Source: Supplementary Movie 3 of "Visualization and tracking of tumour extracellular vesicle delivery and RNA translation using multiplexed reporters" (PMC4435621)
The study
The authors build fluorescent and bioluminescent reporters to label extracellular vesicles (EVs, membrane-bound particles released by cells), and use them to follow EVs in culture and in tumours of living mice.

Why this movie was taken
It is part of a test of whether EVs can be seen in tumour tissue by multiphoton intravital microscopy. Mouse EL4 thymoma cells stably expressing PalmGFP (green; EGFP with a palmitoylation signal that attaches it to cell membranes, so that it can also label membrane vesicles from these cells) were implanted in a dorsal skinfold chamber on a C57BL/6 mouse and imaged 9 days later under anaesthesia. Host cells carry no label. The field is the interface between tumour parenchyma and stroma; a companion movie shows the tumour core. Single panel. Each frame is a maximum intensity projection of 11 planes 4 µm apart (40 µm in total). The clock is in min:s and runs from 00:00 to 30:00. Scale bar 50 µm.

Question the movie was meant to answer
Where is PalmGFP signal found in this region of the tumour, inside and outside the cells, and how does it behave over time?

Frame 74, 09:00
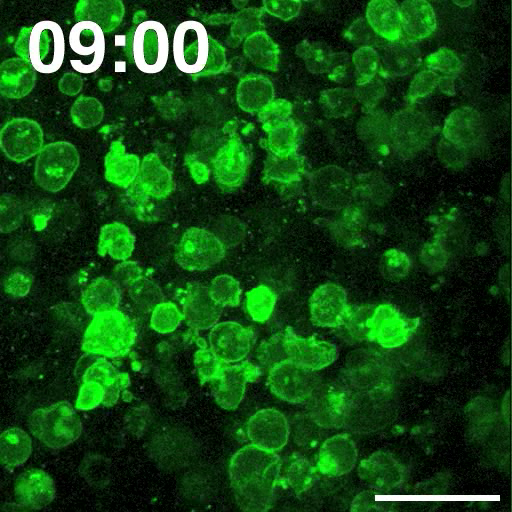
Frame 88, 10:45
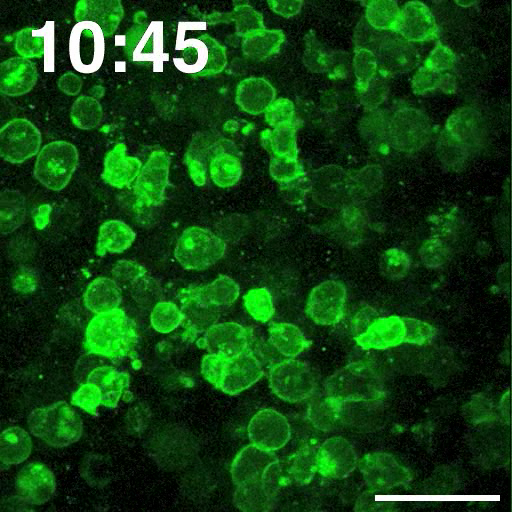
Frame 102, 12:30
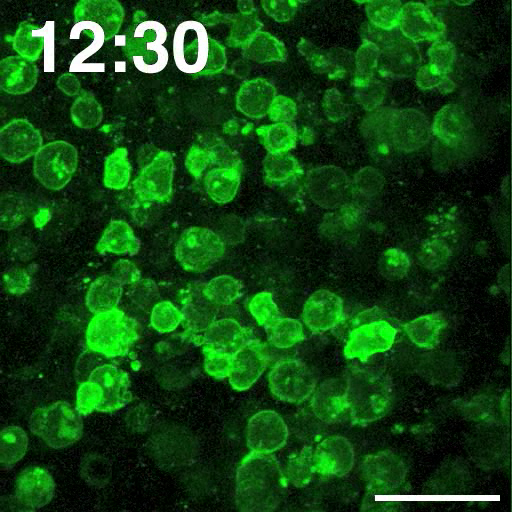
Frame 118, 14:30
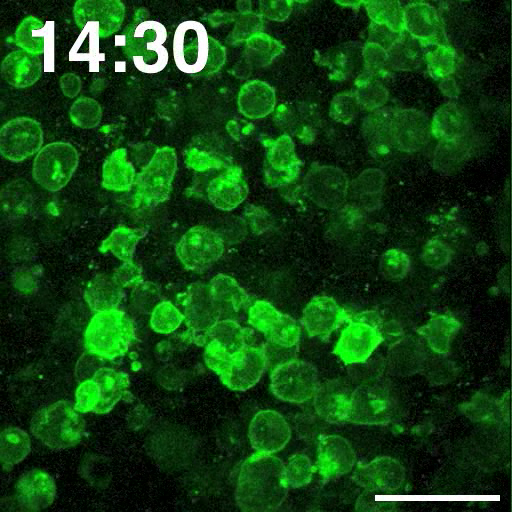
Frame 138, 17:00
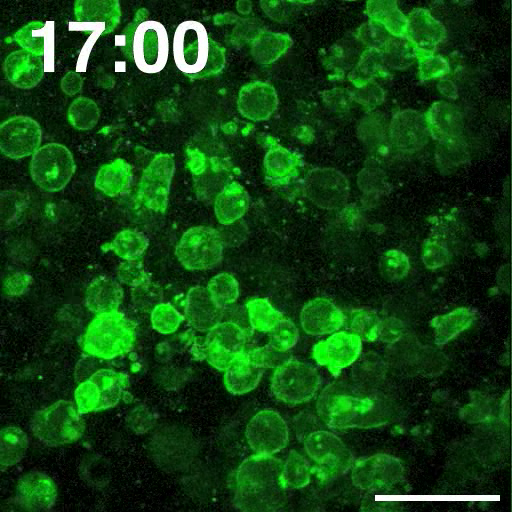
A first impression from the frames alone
A hollow 4 µm PalmGFP body necks off a contracting tumour cell and persists for about 19 minutes. A hollow rimmed knob grows from about 08:00, shows a narrow neck near 09:15 and is separated by a dark gap by 10:30. A matching ring lies near the same place to 29:45 while the adjacent cells reshape. This is the best candidate in the movie for a large membrane body leaving a cell, far above small-EV size. A bleb shed by a living, reshaping cell would be a source of large vesicles in vivo. Identity is less certain while other cells obscure the ring.

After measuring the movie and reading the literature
A small hollow membrane ball beside tumour cells
In a living mouse tumour, one hollow membrane ball about 4.5 micrometres wide comes into view as a neighbouring cell draws away, but a flattened recording cannot show whether that cell shed the ball or only uncovered one already there.

The question is whether a tumour cell in a living mouse was caught shedding a large membrane bubble. The evidence is one ring, in one movie. The tests that would decide it, single z-planes and a death marker, are unavailable, and the start is obscured.

The object is real. Left of a large round cell, a closed ring about 4.5 um across becomes visible from frame 64 (about 08:00), has a waist against a bright irregular cell at frames 70-80, and has a dark gap on its lower left at frames 86-90, near 10:30. The one splice found, at frames 239-240, is after the event.

Growth is not established. The ring's centre moves only about 1.8 um between frames 64 and 86 while the neighbour pulls away. Uncovering a body already there would look the same. A bright patch sits within about 2 um of the spot from the first frame while other cells slide past. But the patch is brighter and solid, and at frame 52 the exact later place is too dim over nearly half the ring's area, so an earlier ring would have had to lie about 2 um away. My test that a ring could have been hidden is weak, because it picks the best of many positions.

Release is not established either. The gap is one-sided: with the right side included the brightest-pixel minimum is 116-135, against 54-69 without it. From frame 98 bright cell material is again close on the right, although the lower-left gap stays dark through frame 102, which counts in favour of separation there. Planes 4 um apart merged by projection can hide a tether or overlap in depth.

Persistence for 19 minutes is probable, not shown. Early and late rings match in radius and rim brightness and lie within about 1.5 um, but a cell covers the place around frames 186-214, a second ring lies beside it, and forward and backward tracks disagree.

Other ring-like objects are poor comparators: three in this movie, one in Movie 2, some changing shape. The budding sequence was seen in 0 of 5 other movies, none searched exhaustively.

The source describes tethered ~1 um vesicles and, in soluble-GFP tumours, objects up to 5 um as likely apoptotic bodies. The nearest published event is release of vesicles up to 2.5 um from mammary tumours in mice; larger bodies are known from endothelium and cultured prostate cells.

My judgement: an uncovered existing body about 50%, true shedding about 28%, still attached about 20%. At best this is another case of a known kind.

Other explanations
1. True necking and release of a ~4.5 um bleb (about 28%). For: knob, waist and gap in that order over ~2.5 min; the lower-left gap stays dark through frame 102; the ring could not have been at exactly its later place at frame 52. Against: no outward growth could be seen before frame 64; the ring still abuts another cell; projection hides tethers. Live blebbing and apoptotic budding would remain unseparated.
2. Still-attached bleb or tethered body (about 20%). For: no separation on the right (minimum 116-135); the source describes tethered large vesicles. Against: clear gap on the lower left.
3. Noise, drift or splice artefact (about 2%). Against: seen in many separate volumes; the only splice found is after the event.
Separate question: the late ring is a different body (about 25%, compatible with 1-2 and with the leading explanation). For: tracking fails between, a cell covers the spot, and a second ring is nearby. Against: same radius, same rim brightness, within ~1.5 um.

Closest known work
Nearest: PMC4448148 (opened, passages): intravital release of EVs of 2.5 um and smaller from MDA-MB-231 mammary tumours, in maximum projections. Same kind of event; differs in tumour type and smaller size. What would be left as new is only a larger, lymphoid example, and its release is unproved.
PMC4435621 (source, opened): same tumour; tethered ~1 um vesicles and objects up to 5 um called likely apoptotic bodies; no description of this ring in the passages read.
PMC11496675 (opened, passages): endothelial blebbing and ~3 um EV formation in mouse bone marrow, with rates and death markers; different cell.
PMC4484459 (opened, passages): 1-10 um large oncosomes from non-apoptotic blebbing, filmed release in cultured DU145; in vitro.
PMC5838227 (opened by keyword): EL4 two-photon imaging; only a reference passage returned, so nothing established.

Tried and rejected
A free-fit ring detector locked onto a dark gap between cells at (200-204,335). A single-frame template wandered. A radial template matched well at frames 82-94 and 222-238, but also scored 0.44-0.87 on the solid patch before frame 64, so it cannot date the ring. The 'could hide' test has an unfair null and misses the visible ring at its own place at frames 66-80. Movie 4 registration was inconsistent and its score kept rising with scale. A strict isolated-ring search gave 4 hits in 39 main-movie frames, one being this ring, so it finds clear cases and not prevalence. Of the other 3, only (231,129) is followed for long (frames 2-150) and it changes shape, so it may be a small cell; (292,128) lies within a dimmer halo and becomes ring-like only after ~170; (233,46) is clear only around frames 7-20. These are therefore weak comparators.

